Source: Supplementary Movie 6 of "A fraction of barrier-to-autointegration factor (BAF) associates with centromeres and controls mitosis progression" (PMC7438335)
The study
The authors work with cultured Drosophila S2 cells and ask what a centromere-associated fraction of the chromatin-binding, nuclear envelope protein BAF does in cell division. To disturb it, they use dsRNA to deplete endogenous CENP-C, a centromere protein, in cells that express an RNAi-resistant CENP-C lacking the short motif (FIM) that binds Falafel, a regulatory subunit of the phosphatase PP4.

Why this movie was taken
It is one of the live recordings of cells with this treatment; it shows a CENP-C-depleted cell expressing GFP::CENP-CΔFIM (green, the motif-less CENP-C) and Nup-107::mRFP (red, a nuclear pore component used to label the nuclear envelope). Left panel: transmitted light, maximum projection of three z-planes. Right panel: merged green and red fluorescence of the same field, maximum projection of all z-planes. Spinning-disc confocal, one stack every 2 min; the printed clock runs from 00:00 to 01:34 (h:min). No scale bar is given.

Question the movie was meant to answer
In a cell with this altered CENP-C, what do the nuclear envelope label and the cell look like over time, and do they change?

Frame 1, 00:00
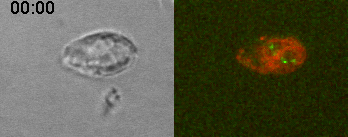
This cultured Drosophila S2 cell is probably in interphase and most likely holds two nuclei. Nup-107, a scaffold component of nuclear pores, rims two rounded, signal-poor spaces pressed together: a smaller one nearer the narrow end and a larger one toward the broader end, with a bright strand where they meet. Each space contains GFP::CENP-CΔFIM foci, so each probably encloses chromosomes. Nup-107 label also spreads through most of the cytoplasm into the narrow end, so the outer edge of the label is not the edge of a nucleus. Transmitted light shows no rounding or furrow.

Normally, BAF bridges DNA and binds inner nuclear membrane proteins and lamin. From other work, mitotic kinases phosphorylate BAF and loosen it from chromatin, and phosphatases reverse this. CENP-C, the platform on which kinetochores are built, binds Falafel through its FIM and brings PP4 to centromeres (PMC4354016), which could keep a local pool of BAF dephosphorylated (PMC9968693). CENP-CΔFIM cannot recruit Falafel yet still reaches centromeres (PMC4354016), so the foci here are expected.

Two nuclei could come from an earlier division without complete cell separation, or from one chromosome set wrapped in two envelopes. A single deeply folded nucleus would look similar in projection, and one frame cannot decide.

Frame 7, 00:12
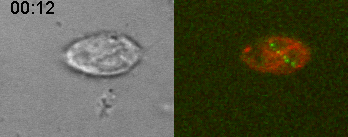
The cell keeps its two rimmed nuclear compartments over these 12 minutes and shows no sign of entering division. Nup-107 still rims each space and marks the bright strand between them. In Drosophila, Nup-107 can stay around the spindle, as in male meiosis (PMC5004606), so retained label alone would not exclude mitosis, but the unrounded cell makes it unlikely.

The GFP::CENP-CΔFIM foci form an oblique row of about four that shifts only slightly. One lies in the smaller compartment, a weaker one over the strand and the others in the larger compartment. The weaker focus was already present and brightens a little, probably as small chromatin or nuclear movements change its depth. A row that crosses two separately rimmed spaces is not a metaphase plate.

At the narrow end, Nup-107 puncta give way to one brighter patch beside a rounder, focus-free space. The patch could be nucleoporin on cytoplasmic membranes, and the space is probably organelle-filled or otherwise label-poor cytoplasm, since it has no centromeres. The cell's tips sharpen and blunt, probably through shifting adhesion, but focus changes contribute. A rounded body with signal in both channels comes close at 00:02–00:04 and leaves without visibly changing the cell.

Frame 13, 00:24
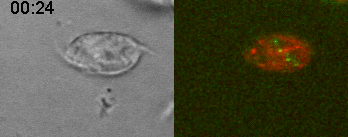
The cell apparently stays in interphase with two adjoining nuclear compartments, and shows no rounding or furrow. Nup-107 patterns them more sharply by 00:24, as a bright strand runs from the second GFP::CENP-CΔFIM focus across the cell between the two signal-poor spaces. The strand is most likely where two envelopes abut and are seen edge-on, which doubles the pore signal; a deep fold in one envelope would look the same.

The foci bend out of their straight row: the focus in the smaller compartment moves a little away from the others, the one over the strand now stands out, and those in the larger compartment rearrange. This fits centromere clusters carried by slow chromatin or nuclear motion, although rotation in depth would look similar in projection.

The bright Nup-107 patch at the narrow end persists without a centromere focus, so it is a lasting accumulation of nucleoporin outside the rimmed nuclei, probably on cytoplasmic membrane.

The cell extends, shortens and re-extends a thin process at its broader-end tip, probably actin-driven, showing active motility while the nuclei change only modestly.

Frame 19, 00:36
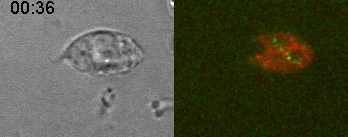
Nup-107 label withdraws from the cytoplasm at the narrow end, while the two nuclear compartments keep their places and the cell stays unrounded and without a furrow. From 00:28 the label shows a notch between the smaller nucleus and the persistent bright patch, and the outlying label weakens. Transmitted light shows cytoplasm still filling this end, so the notch is label-poor cytoplasm beside the nuclei and not an indentation of one nucleus. Nucleoporin-bearing membrane may be moving toward the nuclei or out of the imaged depth. The strand between the compartments becomes patchier as the rest of the label evens out.

The GFP::CENP-CΔFIM foci return to an oblique row that spans both compartments and is slightly longer than at the start, as small shifts or rotation of the nuclei would produce. They neither gather into a plate nor separate into two moving sets.

The cell withdraws its process at the broader-end tip by 00:28–00:30 and sharpens the opposite tip, consistent with continuing actin-based motility and adhesion.

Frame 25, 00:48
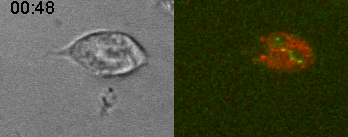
The cell keeps two rimmed nuclear compartments, and still shows no rounding, plate or furrow, while its narrow end loses more Nup-107 label. Nup-107 borders the label-poor notch at every time point, with one bright patch at the edge of the smaller nucleus and another at the end of the label facing the narrow tip. The notch lies outside both nuclei, so it probably marks cytoplasm emptied of nucleoporin-bearing membrane; the movie does not show the cause.

The GFP::CENP-CΔFIM foci stay discrete but rearrange locally. By 00:48 those in the larger nucleus lie along the edge of its Nup-107-poor interior, while one focus stays in the smaller nucleus. In other Drosophila cells, centromeres cluster around nucleoli (PMC3448598), so a nucleolus could organise these foci, but a nuclear interior is label-poor anyway and no nucleolar marker is present. The motif-less CENP-C evidently remains at centromeres.

The cell loses its tip process by about 00:40, then from 00:42 steadily grows a long, thin one at the narrow end. This probably reflects renewed actin- or microtubule-supported protrusion, and fits an adherent interphase cell better than a mitotic one.

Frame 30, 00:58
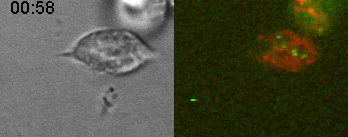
The cell stays apparently in interphase and reshapes its ends more than its nuclei. It shortens the thin process at its narrow end between 00:50 and 00:54, then regrows only a short one, while from 00:52 the opposite end draws out into a lasting point. This probably reflects protrusion and adhesion rebalanced between the two ends by the cytoskeleton.

Nup-107 now rims both nuclei more clearly: the smaller forms an almost complete ring around its own focus, and the larger a ring around the remaining foci, with a strand between. This strengthens the reading of two nuclei in one cell, though a hidden connection remains possible. By 00:58 the patch beside the smaller nucleus looks nearly detached, so it may be nucleoporin on cytoplasmic membrane or a thin envelope extension. The four or so GFP::CENP-CΔFIM foci remain distributed between the two nuclei, with one over their border, and neither align in a plate nor segregate.

A rounded neighbour appears at 00:58, drifting in as a similar body did near the start rather than arising by division. Its broad signal in both channels could reflect higher expression, autofluorescence or poor health.

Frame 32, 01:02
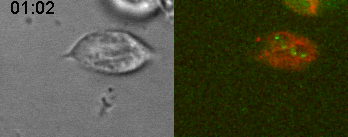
The cell remains apparently in interphase with two nuclei and changes little in these four minutes, still without rounding, a furrow or separating centromeres. Its GFP::CENP-CΔFIM foci keep their order, from the one in the smaller nucleus to those in the larger. The second focus, over the border, brightens at 01:00 and fades again by 01:02, and the central pair briefly spreads, probably because chromatin or a nucleus shifts slightly in depth rather than because motif-less CENP-C is loading or leaving.

Nup-107 still rims both nuclei, with the strand between them clear at 01:02, and its separate patch persists ahead of the smaller one. The other patch, at the end of the label facing the narrow tip, breaks into weaker puncta. This may be nucleoporin-bearing membrane rearranging in the cytoplasm, but two frames cannot separate that from noise or focus.

The cell shortens its narrow-end process to a stub on a broader, tapered base, consistent with continued cytoskeletal remodelling. The rounded neighbour moves away without visibly deforming it, supporting the earlier view that it is a loosely attached, drifting cell and not a daughter.

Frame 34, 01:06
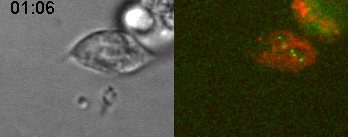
The cell remains apparently in interphase, and both nuclei persist while the rounded neighbour swings back against its flank. Nup-107 rims the smaller nucleus as a distinct ring and the larger one beside it more sharply by 01:06, and the patch facing the narrow tip regathers. Its break-up at 01:02 was therefore probably focus or noise rather than lasting membrane remodelling.

The central GFP::CENP-CΔFIM focus resolves into a close pair, which with the outermost focus lies in or over the larger nucleus, while the first focus keeps to the smaller one. This probably reflects a small chromatin or nuclear rotation, since the foci neither align in a plate nor separate into two sets.

The narrow-end process is almost fully withdrawn. The neighbour's retreat was only temporary, but its return still fits a loosely attached cell. The flank beside it looks slightly flattened, but the neighbour's overlapping image hides part of the true edge, so an effect of contact cannot be told apart from overlap.

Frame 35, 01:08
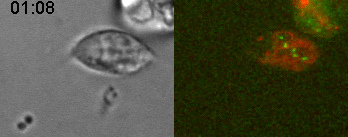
The cell stays apparently in interphase, and its flank shows as a smooth convex curve once the rounded neighbour pulls away again. The neighbour's image covered part of the edge at 01:06, so whether contact had pressed it in is unknown; either way it leaves no lasting deformation, and both tips of the cell hold their positions.

About five GFP::CENP-CΔFIM foci now lie in an oblique series across the two nuclei, because the second one has brightened again while the close central pair persists. It did the same at 01:00 before fading, so small movements in depth remain likelier than motif-less CENP-C loading in two minutes. The series still spans both nuclei, which argues against a plate.

Nup-107 keeps both rims, the notch in the narrow-end cytoplasm and the detached patch ahead of the smaller nucleus, while the label facing the narrow tip looks more drawn out, a change too brief to call remodelling.

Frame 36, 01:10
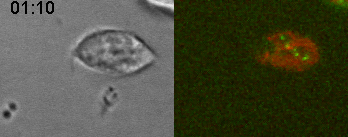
The cell still appears to be in interphase, and it keeps its spindle shape after the rounded neighbour has almost left the field. Without contact, the flank that faced the neighbour is straighter toward the tip and meets the rest of the cell at a slight shoulder. Such flattening therefore needs no outside pressure: the cell's own cortical tension and tip adhesion, or focus, could produce it.

The separate Nup-107 patch ahead of the smaller nucleus is no longer seen, while a spot at that nucleus's own rim now reaches closer to where it was. The patch may have joined the envelope or moved out of focus or below noise, which one frame cannot settle. The label-poor notch stays open between the smaller nucleus and the patch facing the narrow tip.

The GFP::CENP-CΔFIM foci keep their order across both nuclei, so the motif-less protein stays at centromeres with no sign of segregation.

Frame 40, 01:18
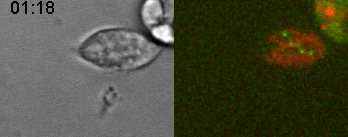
The cell stays apparently in interphase and creeps a short way toward its broader-end tip, carrying its nuclei along. That tip advances by 01:12 and the opposite one follows from 01:14, while debris beside the cell stays put, so this is real displacement rather than stage drift. It probably reflects cytoskeletal protrusion and shifting adhesion. The advancing tip blunts at 01:14 and draws to a point by 01:16, before the returning neighbour reaches it at 01:18. Contact therefore did not start the movement, although the neighbour now hides the tip's exact shape.

Nup-107 keeps both nuclear rims and the strand between them, and by 01:18 more clearly rims the interior of the larger nucleus beside its foci. The separate patch ahead of the smaller nucleus has not returned, making a one-frame loss of signal unlikely, but its fate remains unknown. The narrow-end cytoplasm stays poor in label.

The GFP::CENP-CΔFIM foci travel with the nuclei in their oblique order, neither tightening into a plate nor separating, consistent with motif-less CENP-C remaining at centromeres.

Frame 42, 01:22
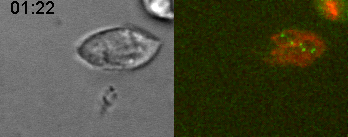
The cell stays apparently in interphase and pauses its creep: neither tip advances along the cell's axis, and the nuclei hold their places. The broader-end tip instead shifts sideways by 01:22, toward where the neighbour had been, and stands out as a sharp point once that neighbour pulls away. Cortical tension between adhesion sites could reposition it, and a brief tug from the neighbour is possible, but overlap hid the tip beforehand. A faint fringe along the newly exposed flank may be a thin ruffle or an edge out of focus.

Nup-107 shows the label-poor notch beside the smaller nucleus most clearly at 01:20 and keeps it at 01:22, while the interior of the larger nucleus blurs, probably from focus or noise.

Five or six GFP::CENP-CΔFIM foci now stand out, the outermost looking double. Their oblique series across the two nuclei is slightly more spread, as small nuclear rotation would produce, so motif-less CENP-C remains at centromeres with neither alignment in a plate nor segregation.

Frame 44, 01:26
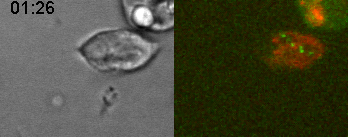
The cell remains apparently in interphase, still paused, and remodels its ends without moving its nuclei. The broader-end tip narrows as its flank hollows, already by 01:24 while a gap still separates it from the neighbour, so contact did not start this. By 01:26 the opposite tip is also drawn to a finer point. Cortical tension between two adhered ends probably produces both shapes.

Nup-107 keeps the notch with a patch on each side and again rims the larger nucleus, so its blurring at 01:22 was not lasting; the smaller nucleus keeps its own rim. The GFP::CENP-CΔFIM foci keep their oblique order across both; the outermost one weakens while the central pair looks brighter and closer, as slight nuclear rotation would produce. No plate or segregation appears.

More of the neighbour is now visible: its strongest signal in the Nup-107 channel coincides with a refractile round body, with diffuse GFP-channel signal elsewhere. This favours an autofluorescent inclusion or a degenerating cell over a normally labelled nucleus.

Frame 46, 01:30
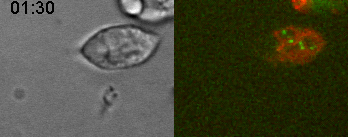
The cell remains apparently in interphase and relaxes its ends while its nuclei stay in place. Cytoplasm fills out the broader-end tip, which widens steadily by 01:30 as its flanks lose much of their hollowing, and the opposite flank becomes smoothly convex. The tip itself barely moves in these minutes, as expected if cortical tension eases around an adhesion that is still holding. The neighbour withdraws over the same time, but the hollowing began before contact, so intrinsic contractility remains likelier than release from pressure. A faint thread beyond the narrow-end tip at 01:28, perhaps a retraction fibre, is barely detectable at 01:30.

Nup-107 by 01:30 sharply rims two label-poor spaces, the smaller nucleus with its one focus and the larger with several, with a labelled strand between them. Their recurrence, each with its own rim and centromeres, supports two lasting nuclei rather than passing folds, although the projection cannot exclude a bridge. The label-poor notch stays open beside them. The GFP::CENP-CΔFIM foci keep their order across both; the outer one fades at 01:28 and returns, as depth shifts would produce, without alignment or segregation.

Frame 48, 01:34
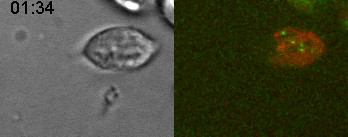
The cell ends the recording still apparently in interphase, with its broader-end tip remodelled. That tip blunts and draws back by 01:32, then re-forms a point by 01:34, shifted sideways, while the nuclei hardly move. Adhesion there probably releases and re-forms, though focus may exaggerate the blunting. A faint thread at the narrow end, visible again at 01:32, still suggests a retraction fibre.

Nup-107 still rims both nuclei, with brighter label at the narrow-end edge of the smaller one from 01:32 and on the facing side of the notch by 01:34. The outermost GFP::CENP-CΔFIM focus fades at 01:34, as it has before, while the others keep their order.

Over 94 minutes, the cell neither divides nor merges its two rimmed nuclei, and motif-less CENP-C stays in discrete foci in both. A two-nucleus state that lasts this long in interphase is most simply inherited from an earlier faulty division, either one that failed to separate the daughters or one that wrapped a single chromosome set in two envelopes. This recording shows neither that division nor a comparison cell.

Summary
BAF links chromatin to inner nuclear membrane proteins. In other work, its phosphorylation in mitosis loosens this link and dephosphorylation helps the envelope reassemble. CENP-C, through its FIM, brings Falafel-PP4 to centromeres (PMC4354016) and could maintain a local dephosphorylated BAF pool (PMC9968693); CENP-CΔFIM lacks that link. The movie shows neither BAF nor PP4 activity.

The cell probably stays in interphase throughout, without rounding, a plate, centromere segregation or a furrow. It most likely has two nuclei: from 00:00 to 01:34, Nup-107 rims a smaller and a larger signal-poor space, separated by a bright strand and each holding GFP::CENP-CΔFIM foci. Nup-107 label also fills much of the cytoplasm. It withdraws from the narrow end, mostly after 00:24, and leaves a label-poor notch outside the nuclei. Foci change in number and brightness, probably as chromatin or the nuclei move in depth. The cell grows a thin process by 00:48, largely withdraws it by 01:06, creeps toward its broader end around 01:10–01:18, then mainly reshapes its tips. A rounded body passes at 00:02–00:04, and a neighbour comes and goes from 00:58, both without lasting effect.

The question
The envelope label outlines two adjoining nuclei, clearest from about 00:50 (00:58, 01:06, 01:30), and they neither merge nor visibly separate. What changes is mainly outside them: the narrow-end label fades, relative to the nuclear region, from over half at 00:00 to roughly a fifth at the end, and a patch detached from the smaller nucleus is lost by 01:10. The cell changes shape and position without dividing.

The movie answers the descriptive question for this one cell, but only partly for the treatment. In the paper's control movie, the dividing cell starts with one rounded Nup-107 rim enclosing its foci, and its two daughters separate. Other ΔFIM movies include persistent Nup-107 through division and another cell with two nuclei. This recording has no view of the preceding division and no measure of depletion, so two nuclei caused by losing Falafel binding are plausible, not demonstrated.

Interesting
First, two nuclei could arise in two ways. The cell may have failed to complete division, or one chromosome set may have been enclosed in two envelopes, since BAF normally keeps membrane at the surface of the chromosome mass (PMC7289584). Confidence is high that two rimmed spaces persist, moderate that they are fully separate. Image DNA and lamin in three dimensions, count centromeres in each nucleus, and photobleach a nuclear GFP in one to test for a bridge.

Second, centromere foci keep roughly the same order across both nuclei, and the row lengthens by about a sixth, mostly by 00:40. The nuclei may shift apart or rotate. Persisting foci do not test the motif's mitotic role, because in other work CENP-CΔFIM sits normally at interphase centromeres but is partly displaced in mitosis (PMC4354016). Confidence is moderate in the arrangement, low in the movement. Follow the same cell into mitosis.

Third, Nup-107 leaves the narrow-end cytoplasm while patches persist beside the notch. Nucleoporin-bearing membrane might be moved by microtubules, or leave the imaged depth; bleaching of the whole label, about 15%, is too small to explain it. Confidence is moderate in the loss, low in its cause. Test with a second nucleoporin, an endoplasmic reticulum marker and microtubule depolymerisation.

